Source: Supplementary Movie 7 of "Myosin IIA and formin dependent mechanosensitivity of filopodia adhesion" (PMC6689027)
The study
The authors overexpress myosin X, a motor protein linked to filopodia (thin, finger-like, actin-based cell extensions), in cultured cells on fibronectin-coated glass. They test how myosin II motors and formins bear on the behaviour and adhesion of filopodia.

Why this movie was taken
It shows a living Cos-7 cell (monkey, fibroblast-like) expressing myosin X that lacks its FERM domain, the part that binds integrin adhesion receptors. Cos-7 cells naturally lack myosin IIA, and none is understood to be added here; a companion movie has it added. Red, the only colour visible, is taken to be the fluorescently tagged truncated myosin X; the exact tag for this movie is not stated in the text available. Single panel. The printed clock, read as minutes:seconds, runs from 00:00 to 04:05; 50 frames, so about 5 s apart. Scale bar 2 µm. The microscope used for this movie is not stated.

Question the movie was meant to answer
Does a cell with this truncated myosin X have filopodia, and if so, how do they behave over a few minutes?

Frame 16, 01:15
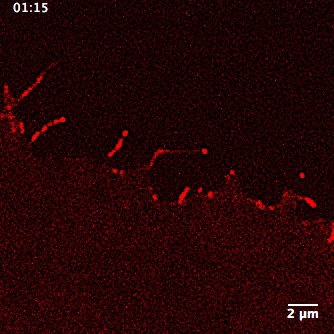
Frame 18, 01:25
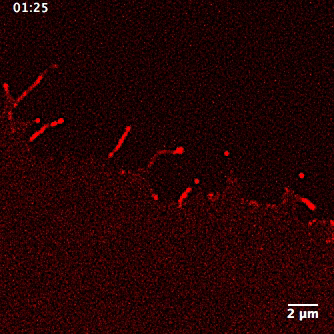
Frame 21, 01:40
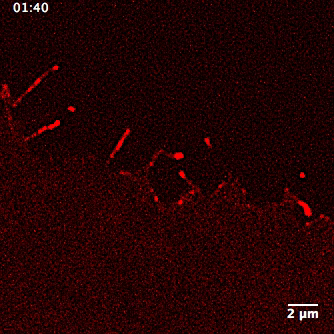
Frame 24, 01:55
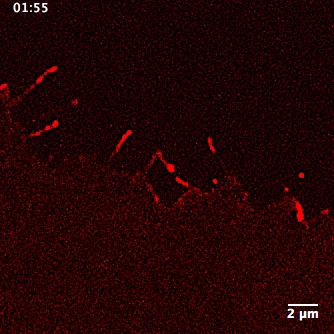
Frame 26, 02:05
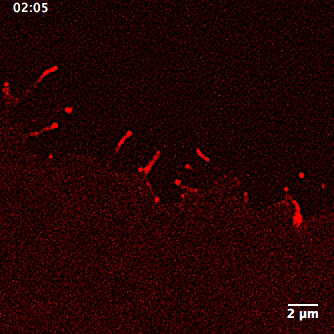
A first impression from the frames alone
Recurring sequence: compact spot while advancing, rod growing cellward once stalled. Seen: during each burst truncated myosin X is a compact spot with little or no visible shaft. After the advance stops, the spot draws out toward the base over about 5-20 s: bulge spot 01:30-01:55, far-left spot 01:40-02:25, fork's neighbour 03:05-03:15, the last new filopodium 03:25-03:35. Sway or collapse usually comes next. Each case is in the notes, but not as one cycle. Inference: motors may stay concentrated only while the barbed ends are growing or while they are walking as a cluster. Once growth stops, rearward flow carries them back as a streak, so spot shape could report the state of the tip. If so, the streak's growth rate would estimate flow inside one filopodium without an actin label.

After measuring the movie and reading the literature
Some motor dots stretch after filopodia slow
In some thin cell fingers driven by a shortened myosin X (3 of 7 bursts followed in one cell), the motor rides as a compact dot while the finger shoots out and becomes a longer streak within about ten seconds of slowing, but whether new motors pile up or the dot is simply spread out is not settled.

What cannot be tested comes first: the movie has no actin mark, no depth information and clipped intensities, so the cause of the shape change is open.

Truncated myosin X, lacking its integrin-binding FERM domain, marks the ends of filopodia at the edge of one Cos-7 cell. The first reader proposed a cycle: a compact dot during advance, then a rod drawn cellward after the tip stalls, perhaps by rearward actin flow.

Of seven launches I followed, three fit (A, C, E). Their dots were 0.40-0.46 µm long in flight, 0.7-0.9 µm one frame after slowing and up to about 1.2 µm later, although C's tip was slowly retracting rather than still. One lengthened on reversal, one about 25-30 s late after a dim spell, one while its tip still jumped, and one after dimming and swinging. Three immobile spots never lengthened. Across all automatically linked objects, length was unrelated to speed (p=0.54), and compact dots lengthened in only 2% of stalled links against 23% of fast ones. That test is crude, but it rejects a general rule.

Two of four launches in Movie 8, with the same construct plus myosin IIA, show it clearly, and one case is visible with full-length myosin X in Movie 5. In Movie 2 at least one slowed spot stayed compact.

Two mechanisms compete. If motors keep arriving at a slowed tip, total signal should rise; if one dot is spread, it should not. In Movie 7 signal rose 1.7-2.6-fold in four of five measured launches and fell in the fifth; deconvolution allowing for clipping agreed for A, C and E. But in Movie 8 it rose only 1.2-1.4-fold on slowing, and was already rising during advance. I lean toward arrival plus spreading, without firm evidence. The inner edge moved at 12-103 nm/s, so streak growth is not a dependable flow meter, even though one value matches the paper's 31 nm/s for rearward myosin X.

In the passages and in Figs 1 and 2, the source paper describes comet tails, rearward patches and tip refilling, and plots only survival and lifetime for this construct. The nearest work I opened counts Myo10 in U2OS filopodia and already links more motor to slower tips and proposes tip traffic jams; a myosin XV model treats drifting, jammed motors. What remains new is the timing of dot-to-rod change with slowing, in a handful of filopodia.

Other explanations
1. Reader's model, a fixed cluster drawn back by flow or spreading (about 30%). For: Movie 8 Q and T, where total signal rises only 1.2-1.3x; A's inner edge moves 31 nm/s, equal to the paper's 31 nm/s for rearward patches in HeLa. Against: the 1.7-2.6x rises in Movie 7; edge speeds of 12-103 nm/s across A, B, C, E and H, too varied for one flow rate, though moving tips contaminate them. A still tip with steady flow would also need continuing assembly (inference).

2. Focus or tilt (about 15%; higher for B and L, which dim before lengthening). Against: A, C and E stay bright; G shows a dim in-focus shaft behind its compact dot.

3. Folding, collapse or overlap with neighbours (about 10%; likeliest in D, late E and G).

4. Motion or SIM artefact: unlikely, because motion should smear the moving dots, which are the compact ones.

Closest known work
Nearest: PMC11527427 (opened), Myo10 counts in U2OS. Same: puncta from about 0.25 to over 1.5 µm, a proposed tip traffic jam, more motor in slower puncta, elongation about 160 nm/s, accumulation during elongation (as in Movie 8). Different: full-length motor; no shape change timed to slowing in the passages read. What is left as new is only that timing, in 3 of 7 launches here and 2 of 4 in Movie 8.

PMC4558574 (passages opened): myosin XV experiments and model; stalled motors drift with treadmilling actin and form jams. Different motor; no dot-to-rod change on tip stop in the passages read.

PMC5651867 (passages opened): myosin X multi-cycle elongation in COS7, FERM loss shortens filopodia; no shape cycle in the passages read.

PMC6689027 (source, passages opened): comet tails and rearward patches.

PMC10790087, PMC10801316, PMC5346999, PMC5025751: search summaries only.

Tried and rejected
Automatic all-track comparison: no speed-length relation, and lengthening was rarer after stalled than moving links; kept as evidence against a general rule. It failed on Movie 8 because the cell mask failed, so hand-placed windows were used. Early tracks jumped to neighbours and were discarded. Single-Gaussian fits were unstable on clipped dots. Reading actin flow from streak growth was rejected because edge speeds vary from 12 to 103 nm/s. My first reading, nearly fixed motor content in flight then doubling at arrest, was narrowed because Movie 8 does not repeat it.

